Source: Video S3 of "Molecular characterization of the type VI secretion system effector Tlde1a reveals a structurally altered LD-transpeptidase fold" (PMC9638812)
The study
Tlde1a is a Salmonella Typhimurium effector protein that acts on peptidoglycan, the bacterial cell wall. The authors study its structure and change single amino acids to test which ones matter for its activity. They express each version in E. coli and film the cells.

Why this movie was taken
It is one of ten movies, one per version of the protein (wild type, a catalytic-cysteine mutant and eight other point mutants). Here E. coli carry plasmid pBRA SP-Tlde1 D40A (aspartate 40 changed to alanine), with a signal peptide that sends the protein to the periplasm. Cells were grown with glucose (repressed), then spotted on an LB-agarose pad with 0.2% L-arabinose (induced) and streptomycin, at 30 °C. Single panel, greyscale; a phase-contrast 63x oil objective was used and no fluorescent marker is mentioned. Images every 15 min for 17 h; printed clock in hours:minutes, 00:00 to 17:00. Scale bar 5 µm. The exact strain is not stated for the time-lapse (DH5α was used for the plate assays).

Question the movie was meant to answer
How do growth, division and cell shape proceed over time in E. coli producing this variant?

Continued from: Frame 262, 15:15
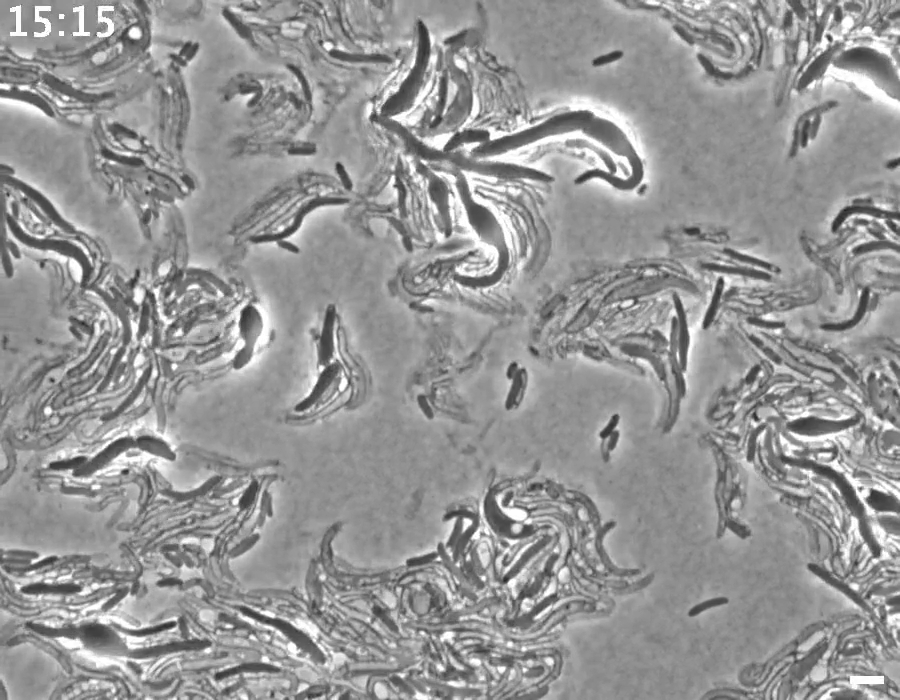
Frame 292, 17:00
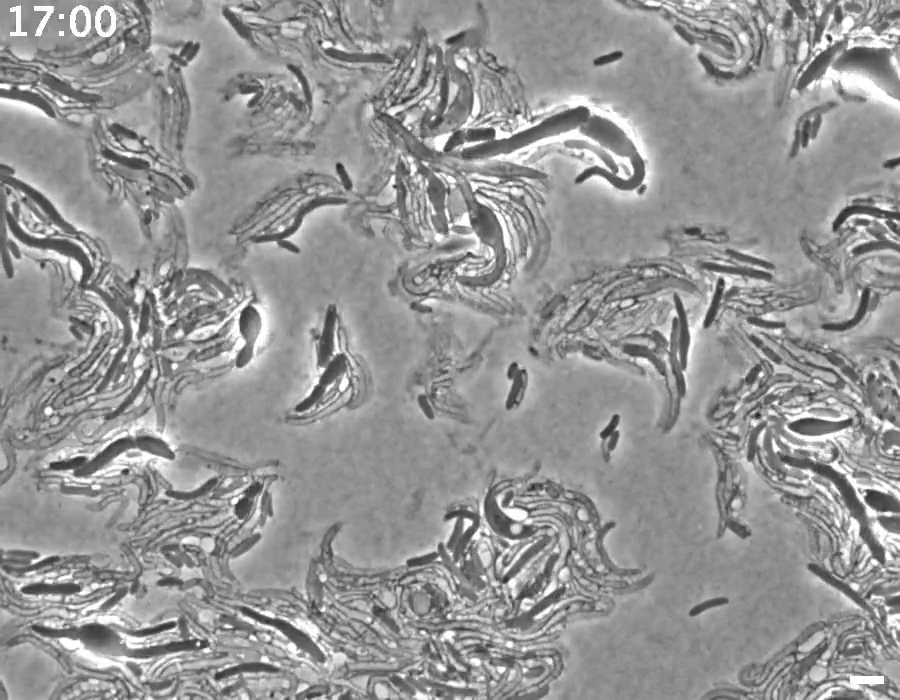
The D40A-expressing cells end the movie still losing large survivors, with no renewed growth. In the central colony, the thick upper rod is dense at 15:15 and a ghost by 15:30, a sudden envelope failure. The long crossing filament and the bulged filament below it instead pale together, slightly by 16:15, grey by 16:45 and nearly empty by 17:00, yet keep their outlines. Such gradual loss probably reflects leakage through a small breach; if the two are one branched cell, as their contact suggests, they would share it.

The arched filament to the right stays dense, and the notch at its widest bend deepens into a clear gap with the two halves stepped apart by 16:45, more like a late septum completing than a simple kink.

The left-hand colony's bulged cell and most isolated non-growing cells remain intact. Across 17 hours, D40A allowed early growth, then impaired division, swelling and lysis. In the companion movies the catalytic-cysteine mutant instead fills the field with short rods, while cells making the wild-type effector stop spreading about an hour earlier and swell into broader shapes. D40A therefore probably retains much of the toxicity, somewhat weakened or delayed, although the movies do not show how much protein each strain makes.

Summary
E. coli keeps its rod shape by balancing peptidoglycan synthesis and cutting against turgor; exported Tlde1a attacks that wall. During the first three hours of induction, the D40A cells grew as straight rods, doubling about hourly, with one isolated cell becoming about six by 02:15. From about 03:45 elongation outran division, giving long, bowed cells of even width, so side-wall insertion continued while septation or separation lagged. Scattered lysis, with a first bleb-like body, at 04:15–04:30 became widespread by 05:30, and net colony expansion nearly stopped. Survivors thickened from about 06:45, to roughly a third wider by 09:15, and by 08:00–10:45 some bulged locally before emptying, probably where turgor stretched weakened wall. Cells were lost singly through 17:00, mostly abruptly but sometimes over 30–60 minutes, leaving rod-shaped casings. A few long cells appeared to divide late. Most non-growing cells stayed dense. The delay probably reflects the time needed for enzyme to accumulate and for altered wall to replace the old.

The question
Cells producing D40A grow and divide normally at first, then elongate with impaired division, swell and lyse. The movie answers the descriptive question clearly: 00:00 shows short rods, 03:45 packed microcolonies with lengthening cells, 06:45 long filaments among ghosts, 10:45 local bulges, and 17:00 many casings with scattered dense survivors, some of them giant. Whether D40A is still active needs the companion movies. The catalytic-cysteine mutant covers the field with short rods and almost no ghosts, so streptomycin and arabinose alone do not cause this damage. Cells making the wild-type effector stop spreading about an hour earlier than D40A and swell into broader, lemon-like shapes. D40A therefore probably keeps substantial activity, weakened or slowed, but one movie per variant without protein levels cannot say by how much.

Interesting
1. Most non-growing cells stay dense while growing neighbours lyse. Similar idle rods occur in the catalytic-mutant movie, so the active enzyme is not needed to arrest them. Damage may require wall synthesis, or these cells may not express the enzyme, perhaps having lost the plasmid. The pattern is clear, the cause uncertain. A tagged effector plus a fluorescent D-amino acid would show expression and wall insertion in each cell.

2. Elongation outlasts efficient division, and this is absent from the catalytic mutant. Septal wall may be more sensitive, or envelope stress or an SOS response may block division. The shift is clear, the mechanism a guess. FtsZ and SOS reporters, with septal wall labelling, would separate these.

3. Bulges form locally, and emptied cells keep rod outlines, so walls probably fail at discrete breaches rather than dissolving throughout. I am fairly confident of local failure, less so of its cause. Membrane and periplasmic markers at one-minute intervals, electron microscopy of sacculi, muropeptide analysis and osmotic protection could test this.

